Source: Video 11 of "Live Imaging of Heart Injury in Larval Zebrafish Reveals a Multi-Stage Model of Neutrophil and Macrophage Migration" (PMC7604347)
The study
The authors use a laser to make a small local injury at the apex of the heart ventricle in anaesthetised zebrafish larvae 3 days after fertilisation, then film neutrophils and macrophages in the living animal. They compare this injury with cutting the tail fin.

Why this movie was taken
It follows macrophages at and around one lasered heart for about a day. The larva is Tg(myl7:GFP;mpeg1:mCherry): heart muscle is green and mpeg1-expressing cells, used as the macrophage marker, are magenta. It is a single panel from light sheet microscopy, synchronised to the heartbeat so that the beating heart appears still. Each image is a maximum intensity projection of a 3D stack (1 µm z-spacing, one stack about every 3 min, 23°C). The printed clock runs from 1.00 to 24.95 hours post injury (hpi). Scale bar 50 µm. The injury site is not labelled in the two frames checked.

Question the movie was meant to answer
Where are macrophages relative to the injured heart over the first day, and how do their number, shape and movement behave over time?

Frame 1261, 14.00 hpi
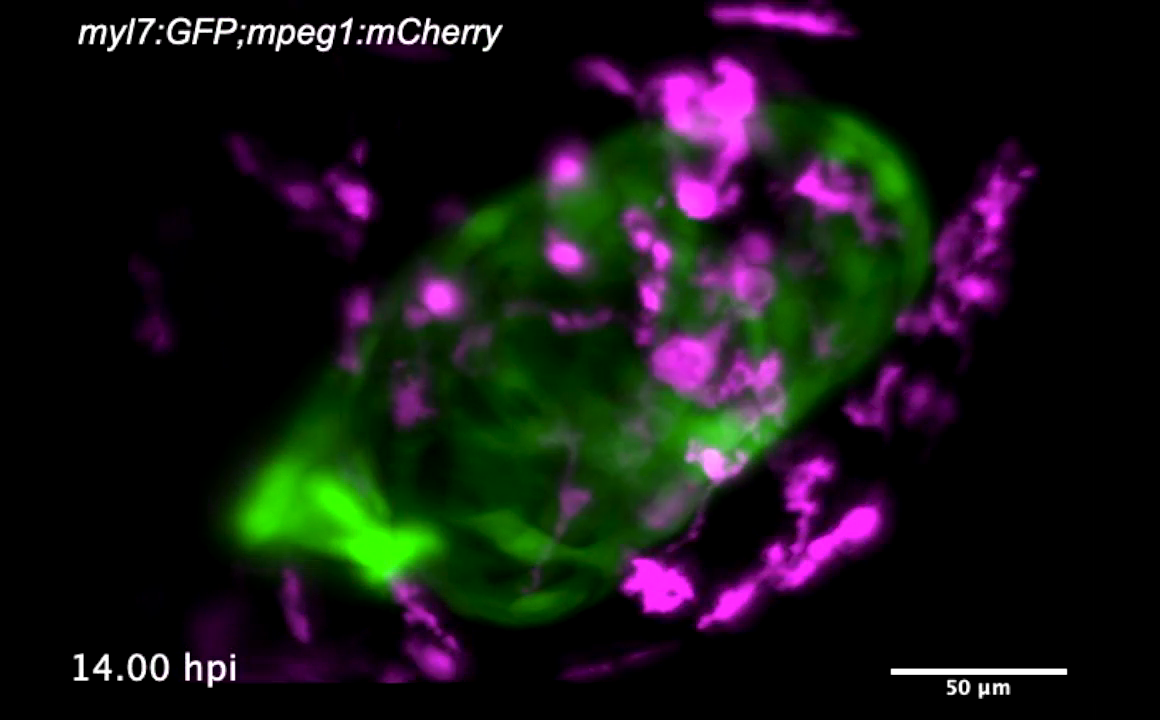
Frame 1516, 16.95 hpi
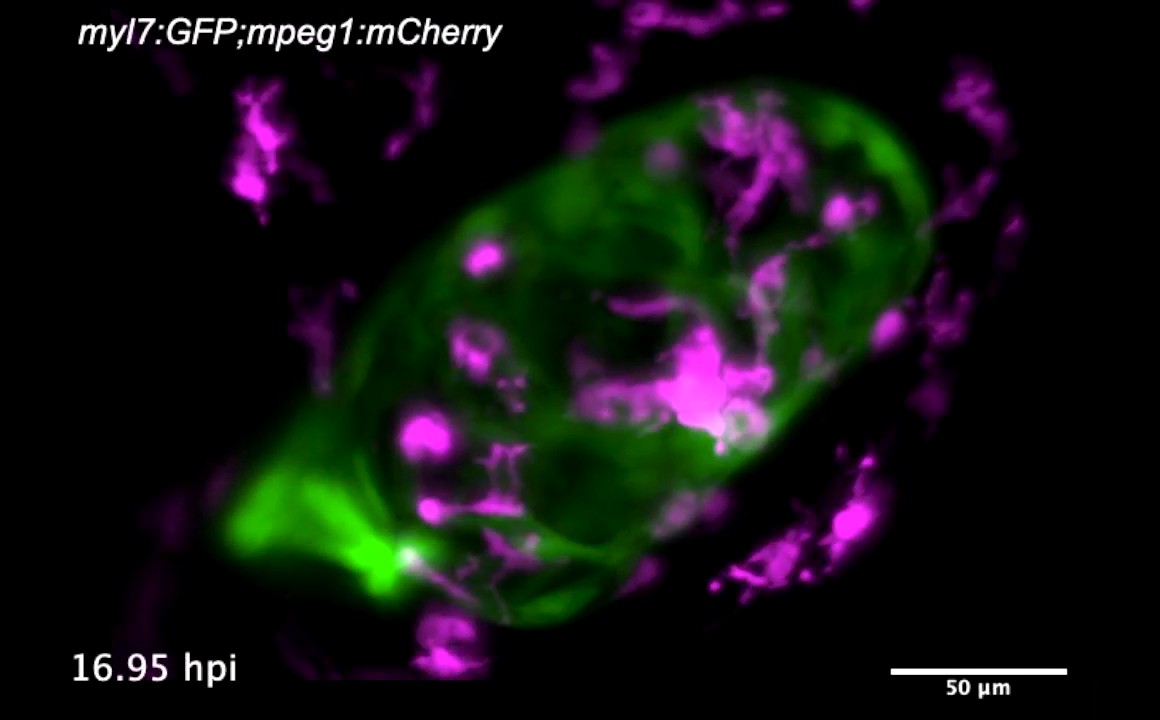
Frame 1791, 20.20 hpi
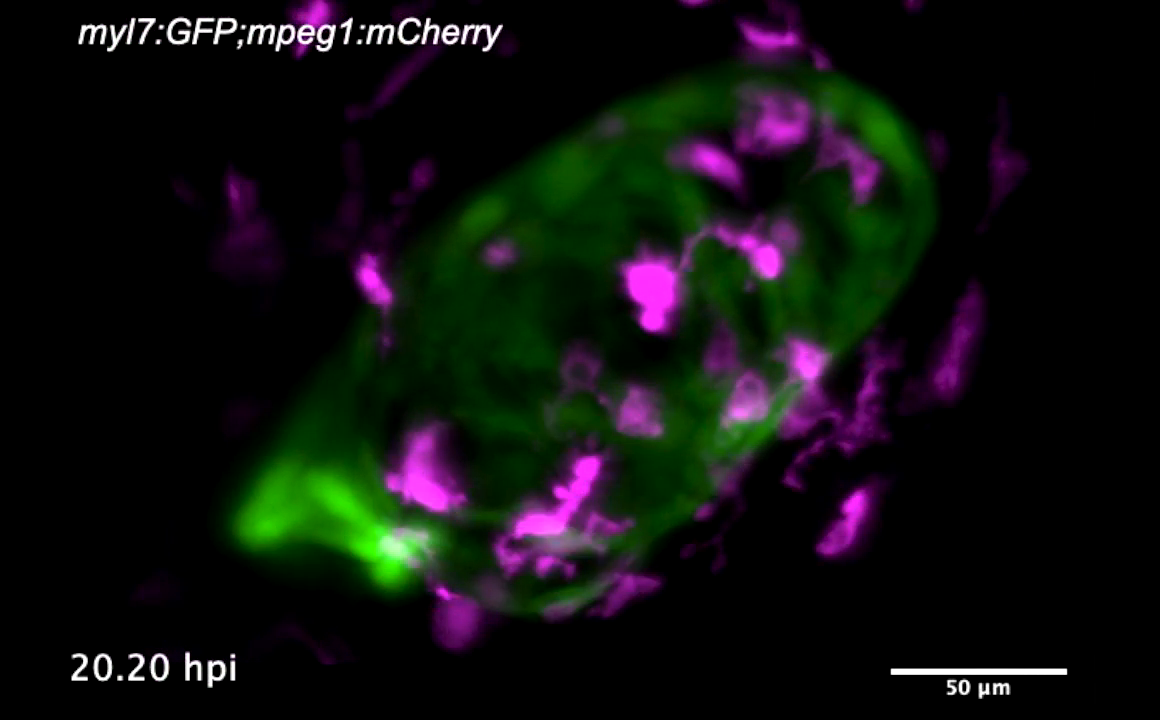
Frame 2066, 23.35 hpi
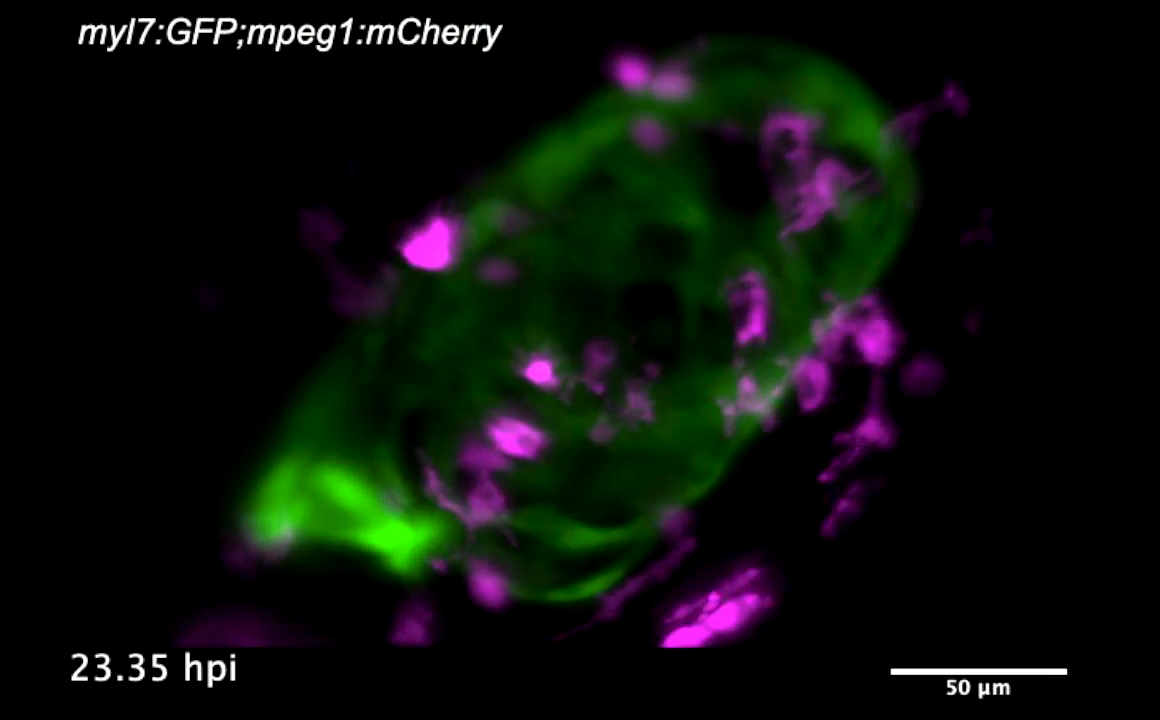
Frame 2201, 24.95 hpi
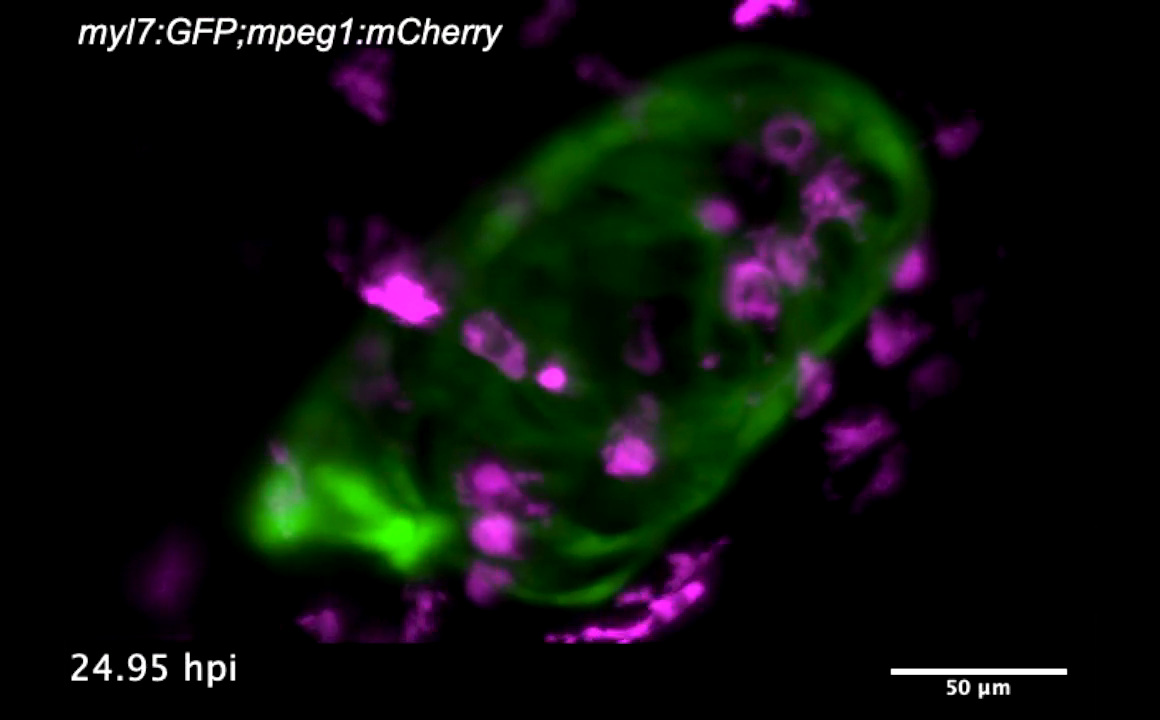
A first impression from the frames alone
A macrophage covers a bright body for about two hours, then a multi-vacuolated bright cell lies beside it: stalled, partial or serial uptake?. The frames show a small, very bright body at 19.10 hpi. A saturated, roughly 20 µm macrophage covers it from about 19.35 to 21.60 with a small knob at its edge. By 22.00 the small body is exposed again, and an elongated bright cell containing several dark round holes lies next to it. At 22.75 the body has a dimmer halo that could be another cell around it, and it is absent by 23.35. It is established that macrophages can engulf dying cells whole or bite off pieces. Inference: the vacuolated cell may be the departing coverer, carrying vacuoles after incomplete uptake, with a later visitor finishing the clearance. Simple overlap in depth, or unrelated cells passing, would look the same.

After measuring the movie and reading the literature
Bright cell sits beside body, then leaves
In one injured fish heart, a big bright immune cell lies against or over a small bright body for over two hours and then disappears within minutes, leaving the body in view; the hole-filled cell seen next to it afterwards appears to be a different newcomer.

What is missing comes first. This is one event in one larva, seen only as a saturated projection. No single planes, death marker or uptake marker can be checked, so contact, death and engulfment remain untested.

Late in the first day after injury, a small bright body is visible in the ventricle until 19.30 hpi. A neighbouring cell reaches it with a thin process. A saturated mass then appears beside it in one step and lies on it by 19.35 hpi. It stays for 46 time points. At 21.65 it has moved 16 µm down-left with the body separate; by 21.70 it is gone, and saturated signal in the heart drops about nine-fold. So the outline of the observation holds.

Two parts change. First, a knob can be isolated at the edge of the mass in 29 of 46 time points, and just before departure it lies where the body emerges. Full covering for two hours is therefore not shown. But the knob wanders by about 7 µm, is hook-shaped at one point, and is not isolated for 10 consecutive time points, so it may at times be part of the cell, and a brief engulfment is possible. Second, the hole-filled cell seems to be a newcomer: after the coverer leaves, a process descends from above and a cell builds on the other side. Its exact parent is unclear because it merges with cells to the right, one of which was already nearby. This largely meets the first reader's refutation condition. Dark holes are ordinary: the supplement assigns such troughs to phagosomes and nuclei.

A long juxtaposition remains. Mass and body show a similar net shift relative to the heart, which favours contact, although registration was poor. Long saturated dwell is rare, at 0.8% of heart pixels, which also argues against chance overlap. The body is about 40% smaller afterwards, as nibbling would give, but size is saturated and its identity is lost while merged. My test of whether sudden exits are common gave no clear independent example. A second body persisted for 64 time points despite visitors. The first fades at 22.75-22.90 while other bright cells cross, so clearance and drifting away look alike.

The source passages and Figure 6 do not describe the event. Hours-long attendance at a dying cell is published for zebrafish microglia, as are aborted uptake and shared clearance. This is at most one further, unresolved example, and the uptake interpretation is not supported.

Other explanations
1. The departing coverer becomes the vacuolated cell (first reader). Against: leaves the opposite way, then two time points (1921, 1925) with no bright cell at the site, then a cell built from above and the right. It could have dimmed or returned unseen. About 0.07.
2. Aborted or partial uptake. For: approaching process, long dwell, body about 40% smaller with non-overlapping ranges (33-48 before, 23-31 after). Against: saturated, thresholded size; the body already varied 33-48 before covering; no marker and no fragment seen in the leaver. About 0.15.
3. Overlap at different depths. For: maximum projection; four other sites also hold saturated signal 30 or more time points, though one is the second small body. Against: shared shift, and rarity of long dwell. About 0.3.
4. Different bodies before and after. For: size change, 11 µm shift, identity lost while merged. About 0.2, overlapping with the others.
5. Motion artefact. Single-time-point blobs occur (frame 1661, 10585 px; bead-like copies in Videos 10 and 12), but cannot give a 46-time-point dwell. Under 0.05.
6. Later clearance by a visitor at 22.75-22.90. Halo and fading fit; so does drifting away, with bright masses crossing the spot. Cannot tell, about 0.3.

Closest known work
Nearest: PMC4553390 (opened by keyword): one zebrafish microglial cell stays at a dying neuron for 251 min on average (n = 4), then moves off, while others inspect and pass. Same: hours-long attendance. Differs: marked corpse, proven uptake, spinal cord.
PMC9674339 (opened): about 40% of microglial phagocytic cups abort; fast imaging, minutes.
PMC7612538 (opened): several fly macrophages often clear one fragmenting corpse; recruitment and uptake 5-7 min.
PMC9616726 (opened): same heart model; macrophages internalise GFP+ heart-muscle debris and become spherical from 24 hpi; the target there is muscle.
PMC7262594 (opened): fly engulfment modes; no handover in the passages read.
PMC10820749 (not opened, abstract only): Müller glia hand dying cells to microglia.
Left as new: only one unresolved example on the ventricle with an mpeg1+ target.

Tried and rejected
- Vacuolated cell as the departing coverer: disfavoured by step-by-step tracking.
- Repeated or spliced frames: only duplicate encodings.
- Global dimming: heart-wide means do not fall at 2013-2025, and the second bright body stays saturated.
- Digestion after exposure: area steady to 2009.
- Sudden exits as commonplace: my earlier claim, withdrawn. Of 6 vanishings among 100 large-object time points, 2 are this event (1717, 1917), 3 are single-time-point blobs (1661, 1969 twice), and 1 (1645) is a cell seen further along later. None is a clear independent match.
- Second body as a repeat: present at all 64 time points 1929-2201, median 422 px, enlarged by overlap at 1 of 64. Small bodies can persist for hours, but it does not repeat the covering.
- Second body as the shrunken coverer: first seen at 1929, 22 µm from the last sighting after two empty time points; unresolved.

